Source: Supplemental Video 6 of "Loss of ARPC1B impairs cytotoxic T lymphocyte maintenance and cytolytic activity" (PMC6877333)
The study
The authors ask what Arp2/3 does in cytotoxic T lymphocytes (CTLs), the cells that attach to and kill infected or transformed cells. They use an Arp2/3 inhibitor on mouse CTLs, and human CTLs grown from a patient lacking ARPC1B, one subunit of Arp2/3.

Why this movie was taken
It is the patient half of a pair; the other movie shows a healthy-donor CTL. The ARPC1B-deficient human CTL expresses mApple-Lifeact (red, F-actin). The targets are mouse P815 cells with membrane-targeted TagBFP2 (blue), incubated with anti-CD3 antibody so that the CTL can recognise them, and plated on ICAM-1-coated glass. Single panel, live spinning-disk confocal, 60x objective, at 37°C. Z-stacks were taken every 12 s; the matching figure shows single confocal slices. Stated duration 26 min (140 frames at 12 s would be about 28 min). No clock or scale bar is visible in the frames checked.

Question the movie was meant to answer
How do the shape and F-actin of an ARPC1B-deficient CTL behave over time around target cells, and what happens to the contact between them?

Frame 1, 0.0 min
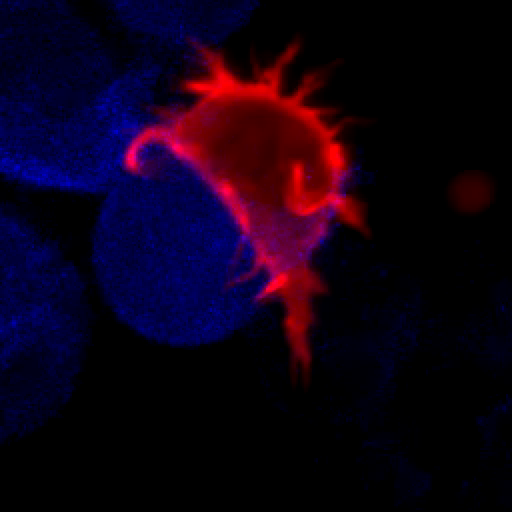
A cytotoxic T lymphocyte (CTL) kills by forming an immune synapse with its target. Here anti-CD3, presumably held by Fc receptors on the P815 cells, engages the T cell receptor complex, while ICAM-1 on the glass offers the integrin LFA-1 a foothold. In normal CTLs, Arp2/3 builds branched actin that drives broad lamellipodia and spreading over the target; cortical actin then thins at the synapse centre, where lytic granules are delivered. Without ARPC1B, branching should be impaired, though the related subunit ARPC1A may partly compensate. The movie asks whether such a cell can shape and hold a contact.

The CTL is already pressed against one P815 cell, its membrane moulded to the target's curve. Lifeact reports an uneven F-actin band along this interface, ending in a hooked protrusion that curls over the target's edge, so some wrapping remains possible. Away from the contact, the cortex bristles with tapered spikes rather than a smooth lamellipodial sheet, and a long, forked process extends past the target's other side. These spikes probably contain bundled linear filaments made by formins or Ena/VASP, but Lifeact cannot identify the nucleator. A curved internal actin band may be a membrane fold. The target is rounded and intact; one frame cannot show whether the synapse is stable or killing has begun.

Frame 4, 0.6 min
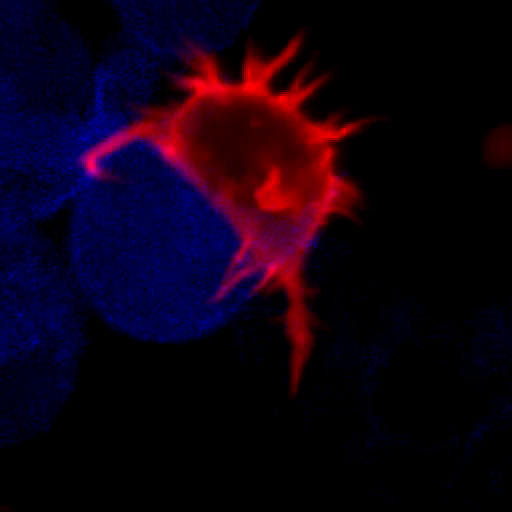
The CTL is keeping hold of its target while remodelling both edges of the contact. Its hooked protrusion straightens into a long arm between the target and neighbouring P815 cells, keeping only a small hook at its tip. The target also shifts away from the CTL body, so the arm is probably growing by actin polymerisation while partly being drawn out as an adhesive tether. At the contact's other edge, thin projections lengthen across the target. Both edges thus advance as narrow, actin-rich fingers rather than a broad sheet, as expected if branched-actin assembly is impaired.

Along the interface, the strongest Lifeact patches fade and the contact flattens. This could be cortical actin clearing at the synapse, but a small focal shift could also dim it, so clearance is not established. The internal actin band shortens and thickens within seconds, consistent with a collapsing fold or ruffle. The rear spikes reshape but persist, and the target shows no sign of death.

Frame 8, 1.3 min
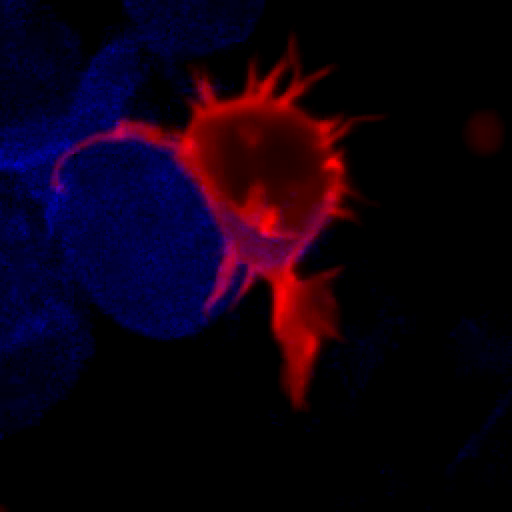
The CTL is extending its grip around the target with a narrow arm while pushing more material into the process on the other side. The hook opens into a wider curve, and the arm then thins sharply as its tip travels farther around the P815 cell. Because the CTL body also draws back slightly, the arm is probably both polymerising and being stretched; its thinning may mean that little actin is left to support it, though part could be leaving the focal plane.

The opposite process swells from a slender spindle into a broad, sharp-cornered sheet. Some sheet-like protrusion therefore persists, perhaps through residual, ARPC1A-containing Arp2/3 or membrane webbing between linear bundles.

The internal actin splits and settles along the edge of a zone where CTL and target-membrane signals overlap. This weakens the collapsing-fold reading: it may instead mark the margin of a contact above or below this plane. The main interface holds, and the target remains intact.

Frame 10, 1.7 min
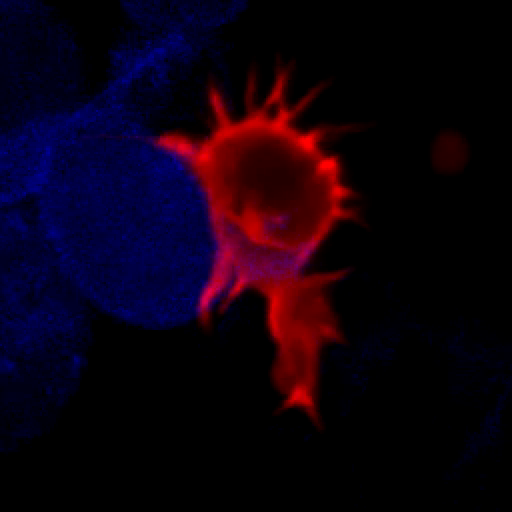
The CTL is losing its grip on one side of the target while continuing to reach out from the other. The long arm fails from its far end: its distal half thins first, then the actin-rich part shortens to a thick stub beside the cell body, leaving only a faint, straight thread. Because the thread no longer follows the target's curve, it is probably a taut membrane tether with little F-actin. This favours stretching and loss of support over the continued growth I suggested earlier, though some of the arm may have left the focal plane. Too little branched actin to reinforce the arm would fit, but healthy cells also retract protrusions.

The opposite process lengthens, and its F-actin concentrates at a newly forked tip while the sheet behind dims, so growth again becomes spiky. The main interface and nearby fingers hold. A small patch of target-membrane signal becomes clearer within the CTL outline; it could be overlapping target membrane or material taken up by trogocytosis.

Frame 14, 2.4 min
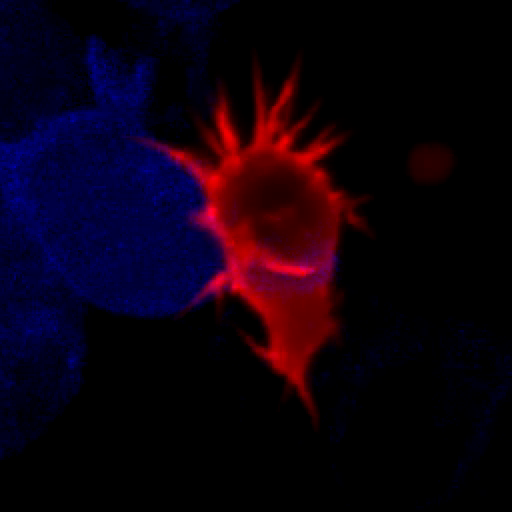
The CTL is renewing its grip with short-lived spikes while its body moves toward the process it sent out earlier. The stub on the failing side regrows into a tapered, actin-rich finger along the target's curve, so the loss of grip I described was partial and reversible. At the opposite edge, the fingers resolve into one main spike along the target. A small new protrusion also pokes into the target mid-interface, making the once smooth contact angular. Without enough branched actin, linear bundles probably push at isolated points, where a sheet would spread the force.

The process shortens from its base into a cone while its tip stays almost in place, suggesting that the tip is anchored, perhaps through LFA-1 on ICAM-1, and that contraction draws the body toward it. The internal actin gathers into a sharp bar within the overlap zone, which fits a contact margin or fold seen edge-on. The small target-membrane patch fades, so it gives little support for trogocytosis. The target remains intact.

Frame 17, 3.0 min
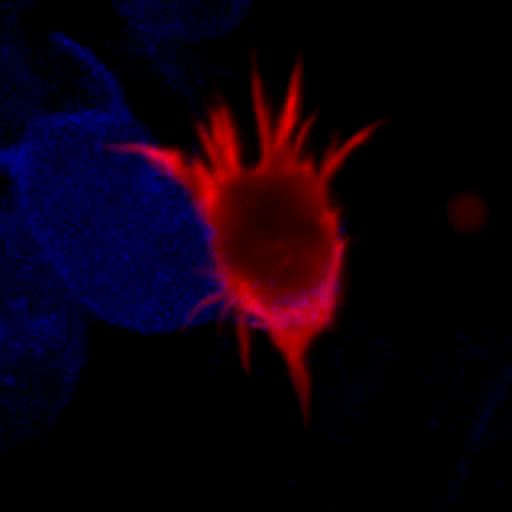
The CTL is hauling its body toward the anchored process while keeping hold of the target. The cone shortens further to a slender tail whose tip barely moves, as expected if contraction pulls against an adhesion. Most rear spikes also keep their tips nearly in place as the cell body withdraws from them, so at least some are probably anchored and drawn out like retraction fibres rather than actively growing.

The regrown finger thickens at its base and reaches farther along the target, while the mid-interface protrusion withdraws and the contact becomes smooth again. The grip is thus strengthened at one edge through a local, reversible protrusion.

The internal actin bar moves with the body, shortens and merges into the actin-rich cell end. The overlapping target-membrane signal remains an unbroken band running from the target across the CTL, and its end sharpens into a tip that turns up along the CTL's far edge. This fits a target extension passing above or below the CTL better than captured membrane carried along by it. The target remains intact.

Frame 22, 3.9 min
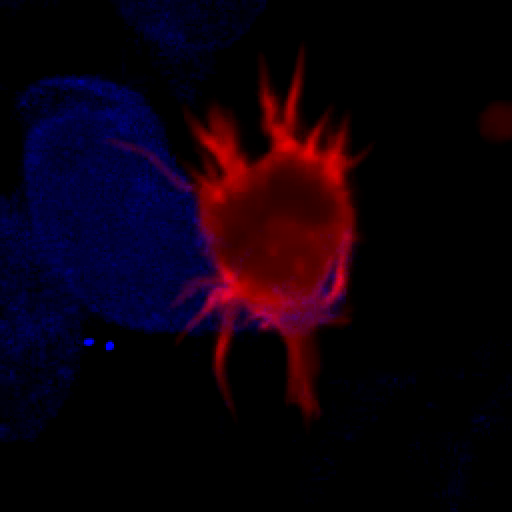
The CTL is losing its reinforced grip at one edge while adding spikes at the other. The regrown finger collapses from its base within about half a minute, leaving an actin-poor thread whose tip stays in place over the target, so the strengthening I described was temporary. This repeated loss of support fits poor actin branching but does not prove it. At the opposite edge, fingers multiply and lengthen, while the tail widens and frays around a nearly fixed tip.

The body stops advancing toward the tail and broadens back toward the rear spikes, which shorten, suggesting relaxation or local spreading; a focal shift could contribute.

A target-membrane-filled slit opens between the cell edge and an outer actin strand on the side away from the target. Its signal joins the band that runs back to the target, so CTL folds are probably flanking the tip of the target's extension rather than enclosing captured material. The target's own process on its free side narrows, then gives way to a broad, rounded cap. P815 cells can change shape unaided, so this is not evidence of killing; the main interface holds.

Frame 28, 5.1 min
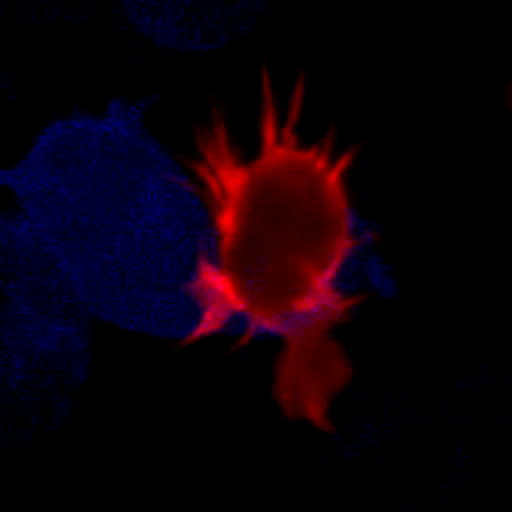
The CTL is narrowing its grip on the target to one edge. The actin-poor thread briefly refills with F-actin from its base, so the finger I called collapsed was still able to rebuild, but within half a minute it shortens and almost disappears. As the body narrows, a gap opens beside the upper interface. At the opposite edge, the long finger retracts and the others converge into a strong, webbed F-actin patch against the target. Contraction would fit the narrowing, though a focal shift could contribute.

The tail suddenly widens into a lobe with weak Lifeact signal, while its tip stays spiky. This could be a thin sheet from residual branching or, less likely given its ragged edge, a pressure-driven bleb.

The slit closes, and the target extension pushes out beyond the CTL's far side, where its tip broadens and forks. A thin, unbroken band of target membrane links this tip to the target along the CTL's lower end, so the target is reaching past the CTL above or below it; trogocytosis is not needed to explain this signal. The target sprouts small protrusions but shows no clear sign of death.

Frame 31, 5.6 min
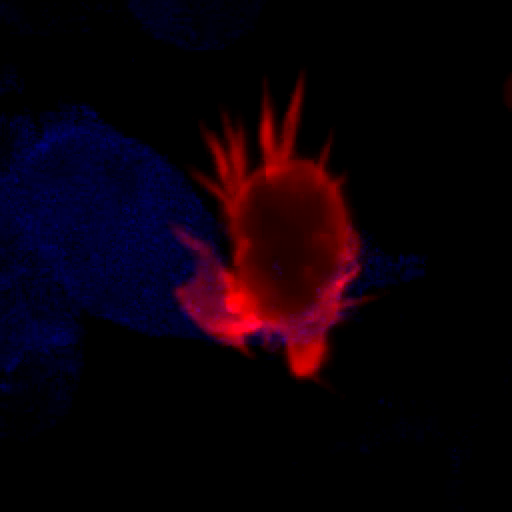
The CTL is shifting its hold from the upper interface to a sheet spreading over the target at the contact's lower edge. The webbed patch fans out between its spikes, one corner extends into a new arm along the target, and the lower spike is lost into a smoother, rounded margin. So this cell can still make a sheet, through residual Arp2/3 activity or membrane filling in between linear bundles. F-actin is densest where the sheet joins the body, perhaps where contraction compacts it. Meanwhile, F-actin fades along the upper interface and the gap there widens.

The tail lobe narrows slowly, then shortens quickly into a blunt, Lifeact-bright stub, trailing a thin thread. An actin-poor swelling that gains F-actin as it retracts makes a bleb more plausible than I allowed, although a collapsing sheet would also concentrate its actin. The thread suggests that the old tip is still partly anchored. Beyond the CTL, the target-membrane signal draws out into a narrow process, and the main target body remains intact.

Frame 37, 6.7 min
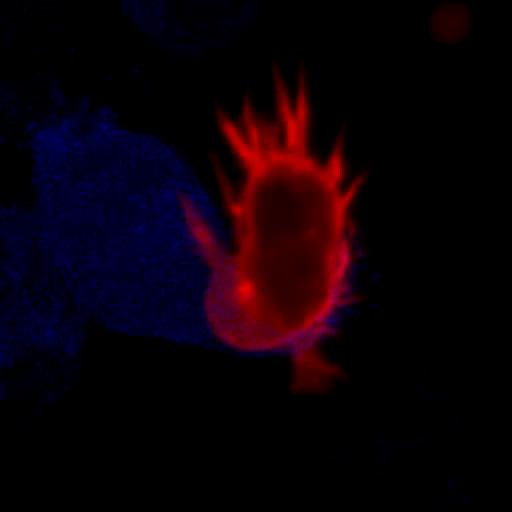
The CTL is turning its angular sheet over the target into a smoother, continuous hold. The sheet's outer corner draws back while its lower margin fills in beneath the body, leaving a rounded lobe with a fine Lifeact rim. The dense F-actin at its base disperses to one bright focus. So this cell can form a broad, smooth-edged contact, through residual Arp2/3 activity or because membrane tension rounds a sheet built another way. It is reshaped more than enlarged, and the slender arm swings along the target as the gap above it persists.

The tail stub shortens within about half a minute, then a thin, sharp-cornered fan opens at the same site. Its angular shape makes me retract the bleb leaning: repeated spreading and collapse of a small sheet fits better. The body narrows and its rear cortex brightens, perhaps through contraction, though focus could contribute. The target process beyond the CTL shrinks to a fringe; the main target stays intact.

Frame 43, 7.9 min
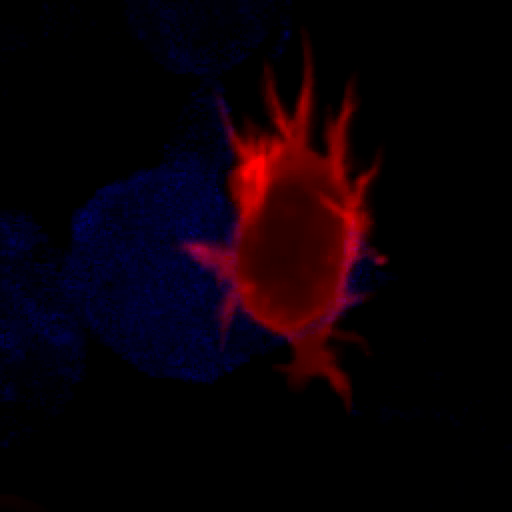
The CTL is losing its smooth lower hold and rebuilding the contact at the upper interface, so the continuous hold I described was short-lived. The rounded lobe shrinks away within about half a minute, leaving a few spikes. The neighbouring arm shortens and fans into a blunt sheet, then tapers again. This cell can therefore make sheets but does not keep them, as expected if residual branching cannot sustain them, though healthy sheets also collapse.

Meanwhile, the target rounds up, shifts toward the CTL and extends a thin process along it, closing much of the upper gap. F-actin foci appear where target membrane reaches the CTL's shoulder and merge into a bright, spiky patch, probably through local receptor or integrin signalling; compaction of folded cortex could also contribute.

Webbing briefly fills the space between the rear spikes, then clears as the longest extends. The tail branches into several pointed arms. The target shows no clear sign of death.

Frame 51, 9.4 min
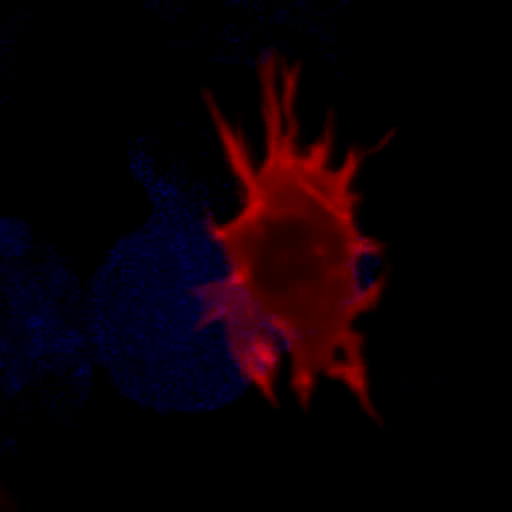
The CTL is shifting its hold again, giving up the upper interface and spreading over the lower part of the target, so the rebuilt contact I described did not last. The F-actin patch at the shoulder stays bright briefly, then frays into spikes within about half a minute, leaving mainly one long spike and a small hook at the target. The neighbouring arm collapses into a dense F-actin knob, which then fades. Below it, a single spike broadens into a pointed sheet over the target, with F-actin later gathering at its far end. This cell can still spread locally, but each spread replaces another; unstable branching would fit.

The target sends a rounded, membrane-rimmed lobe toward the shoulder, then draws it into a narrow process leaning away, reopening the gap. This resembles a reversible bleb, not proof of killing.

The CTL's lower end broadens into the tail, through spreading or a focal shift. Two far-side protrusions close around a pocket of target membrane, perhaps gripping a target extension.

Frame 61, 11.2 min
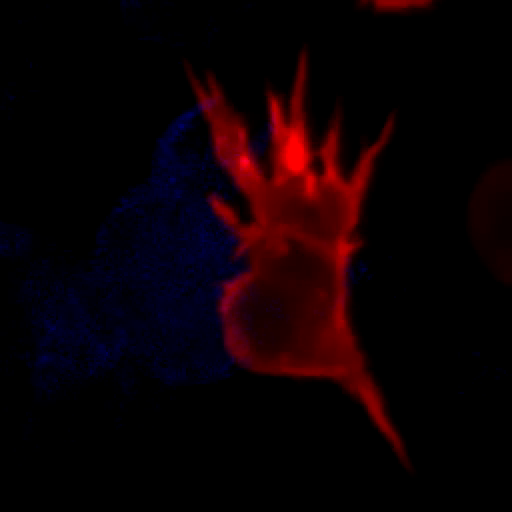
The CTL is pulling itself into two regions: a rounded body against the lower target and a spiky end separated by a narrowing waist. The lower sheet loses its points within about half a minute and merges into a smooth bulge with an F-actin rim. This hold lasts longer than earlier spreads, perhaps because the cell body now presses into the contact. The lower spikes quickly consolidate into one tail, which slowly lengthens. Tension between anchored ends probably helps elongate the cell, while the F-actin band that appears across the waist could mark contraction or a fold.

Toward the spiky end, the shoulder hook becomes thicker spikes, and a long spike broadens into an arm meeting the target's swelling upper lobe. A nearby spike shortens into a dense F-actin knob, suggesting collapse and compaction. The far-side pocket opens, so that grip was brief. The target's rimmed lobe resembles a bleb but does not establish killing.

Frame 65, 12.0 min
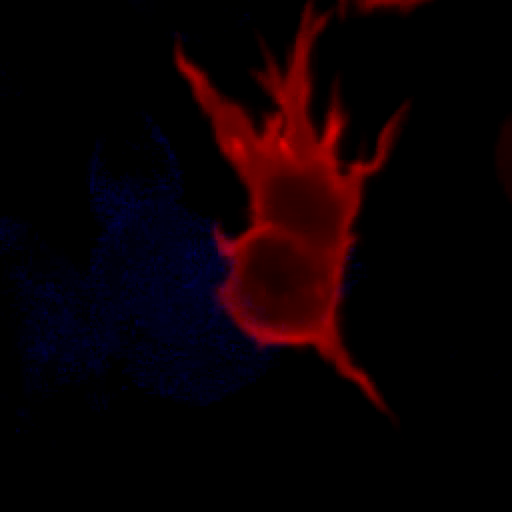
The CTL is moving toward its spiky end and losing the upper half of its grip. The target's rimmed lobe first overlaps the upper arm, then draws away within about half a minute and opens into two thin membrane processes. The arm keeps lengthening through empty space, so its growth is not holding the target. Contact persists along the rounded lower body, with one short spike bent against the target.

The F-actin knob disperses within seconds into webbing and spikes, and the central spike becomes a long, forked trunk. The knob was therefore a transient actin store or fold rather than the collapsed end of a spike. The tail tip now follows the body and the tail kinks, so its anchor has probably slipped; this weakens my idea that tension between two fixed ends elongates the cell.

The waist band sharpens into an arc continuous with the lower cortex. A contractile constriction or deep fold could produce it, but an overlapping second CTL cannot be excluded. The target shows no clear sign of death.

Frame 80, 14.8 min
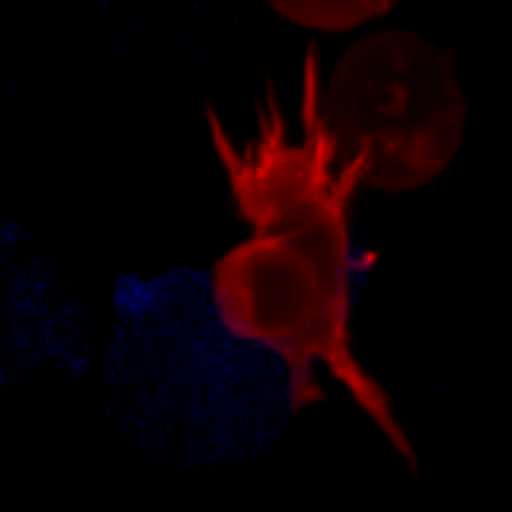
The CTL is pulling in its exploratory end while following its target with a new narrow foothold. The upper arm and forked trunk shorten, and the trunk first crumples into dense, ruffled F-actin knots before giving way to a compact crown bearing new straight spikes. This fits protrusions that repeatedly collapse and are rebuilt as linear bundles, although the nucleator remains unseen.

The target draws its thin processes into a small knob, rounds up and slides toward the CTL's tail end. Contact persists on the lower flank, where a short process lengthens along the target and ends in a splayed foot. The tail extends early, then holds its length, perhaps anchored again. On the far side, an actin-tipped spike meets the target's extension, which a faint band still links to the target at the end of the interval.

The waist arc now outlines a rounded lobe overlapping the rest, making a second CTL more plausible than before; a deep fold remains possible. A smooth, Lifeact-dim cell, probably a low-expressing CTL, drifts up to the spikes. The target shows no clear sign of death.

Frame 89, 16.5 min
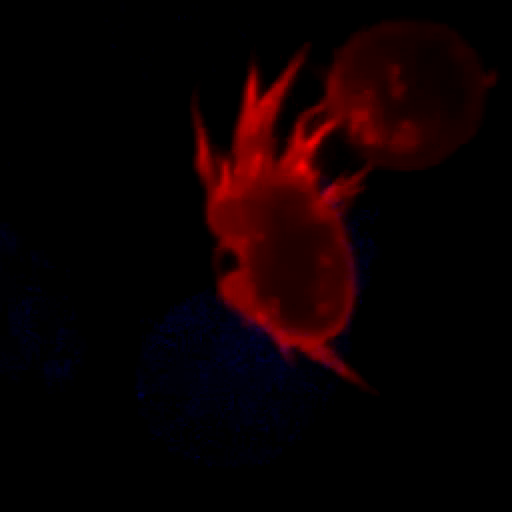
The CTL is drawing itself together into one compact body while its spiky end keeps rebuilding. The waist fills out and the arc-bounded lobe shrinks into a small bulge continuous with the body, leaving a pocket bridged by a thin strand. This favours a deep fold or constriction that relaxed over the second CTL I suggested, although a cell leaving the focal plane is not excluded. The tail stays long at first, with F-actin briefly bright at its tip, then retracts rapidly to a short point, probably because its adhesion released under contraction.

The foot on the target shortens to a stub, leaving a flattened contact along the lower flank. At the other end, one spike thickens into a bright club, then splits into prongs that bend toward the dim cell; two neighbours become webbed at their base. The dim cell briefly extends a protrusion toward them, so contact may influence them. The target absorbs its knob and stays rounded, with no clear sign of death.

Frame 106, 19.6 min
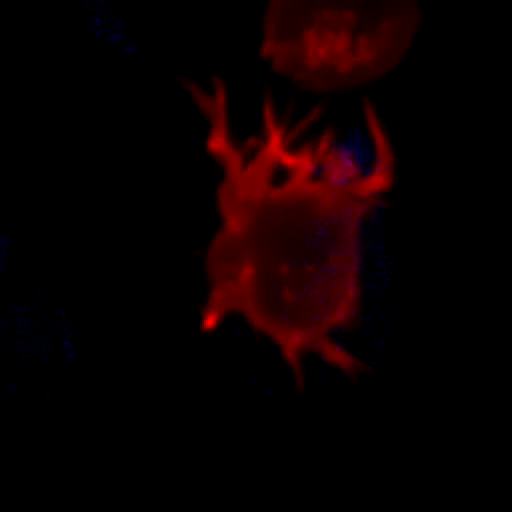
The CTL is losing its hold on the target at the lower flank while the target slides around to the CTL's far side. The lower flank first bursts into short spikes over the target, which withdraw within about half a minute. The target then passes above or below the CTL's lower end into the extension it already had along the far flank, and the centre of its membrane signal shifts by about three-quarters of a target diameter. The target also dims, but so does a neighbouring P815 cell, so bleaching makes this relocation easy to mistake for a disappearance. A new process with an F-actin-bright tip grows where the target has been, and the tail regrows, forks and shortens.

At the shoulder, a small sheet collapses into an F-actin knob, while the spike below it lengthens and curls into a hook with a dense base. Membrane at the tip of the target's extension concentrates inside this hook, partly overlapping Lifeact. The CTL is therefore gripping the leading end of the target and may help pull it round, although the target's own motility could carry it. The prongs near the dim cell fuse into a thick arm, then collapse into a webbed stump and thin spikes. The dim cell reaches out with slender protrusions before separating, so that contact was brief.

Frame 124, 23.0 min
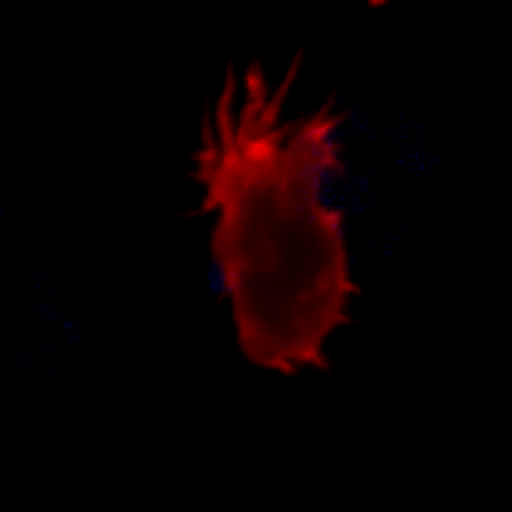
The CTL is rebuilding its contact at the shoulder, replacing its hooked grip with a shallow cup against the relocated target. The hook shortens within about half a minute; F-actin-bright lips then form on either side of a notch in the same flank. The target's faint signal leaves the CTL's lower end and gathers beyond these lips into a rounded profile nearly as wide as the original cell. The contact has therefore moved to another part of the CTL rather than ended, and the target shows no clear sign of death, although its signal is now weak. The notch lasts well over a minute, then opens wider, so the CTL does not engulf its contents here. A target extension also crosses the crown and draws back within about a minute and a half, which is passing overlap rather than lasting uptake.

The body becomes longer and narrower as the actin-tipped side process and forked tail shrink to short spikes, probably through contraction. The thick arm breaks into thin spikes, and the crown keeps remaking them without forming a broad sheet, fitting weak branching. The dim cell leaves. A small target-membrane patch appears at the opposite flank with no visible link to the target, so its origin is uncertain.

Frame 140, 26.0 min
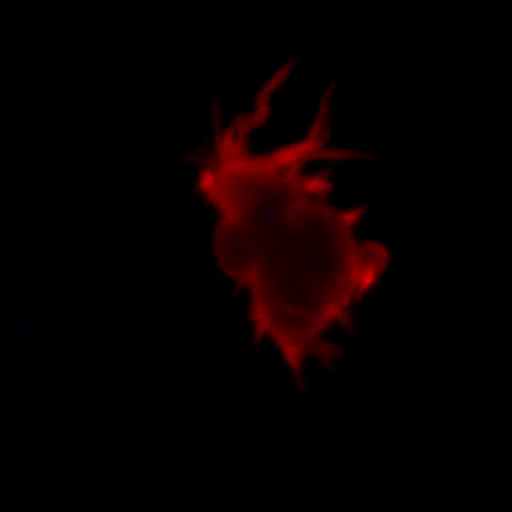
The CTL has no clear target contact left in this plane by the end, yet it keeps making and dismantling protrusions. The rounded target stays against the shallow cup for about a minute, then falls nearly to background over the next minute while a neighbouring P815 cell stays faintly visible. Bleaching alone therefore does not explain the final loss; the target has probably moved away or out of focus, but lysis cannot be excluded. As the target fades, the cup's lips curl together into an F-actin ring around a dark pocket, which breaks within about half a minute and collapses into a knob. The pocket holds no clear target-membrane signal, so this closure is not evidence of engulfment.

The crown divides into two spike groups, one swinging sideways and one long spike kinking, perhaps under compression or as its tip loses its anchor. Farther down that flank, an F-actin focus grows into a club, then a rimmed lobe. The opposite flank rounds into a smooth, Lifeact-dim bulge over about two minutes, slow for a typical bleb, so cortical constriction beside it is plausible. The rear quickly sharpens into a tail and new spikes.

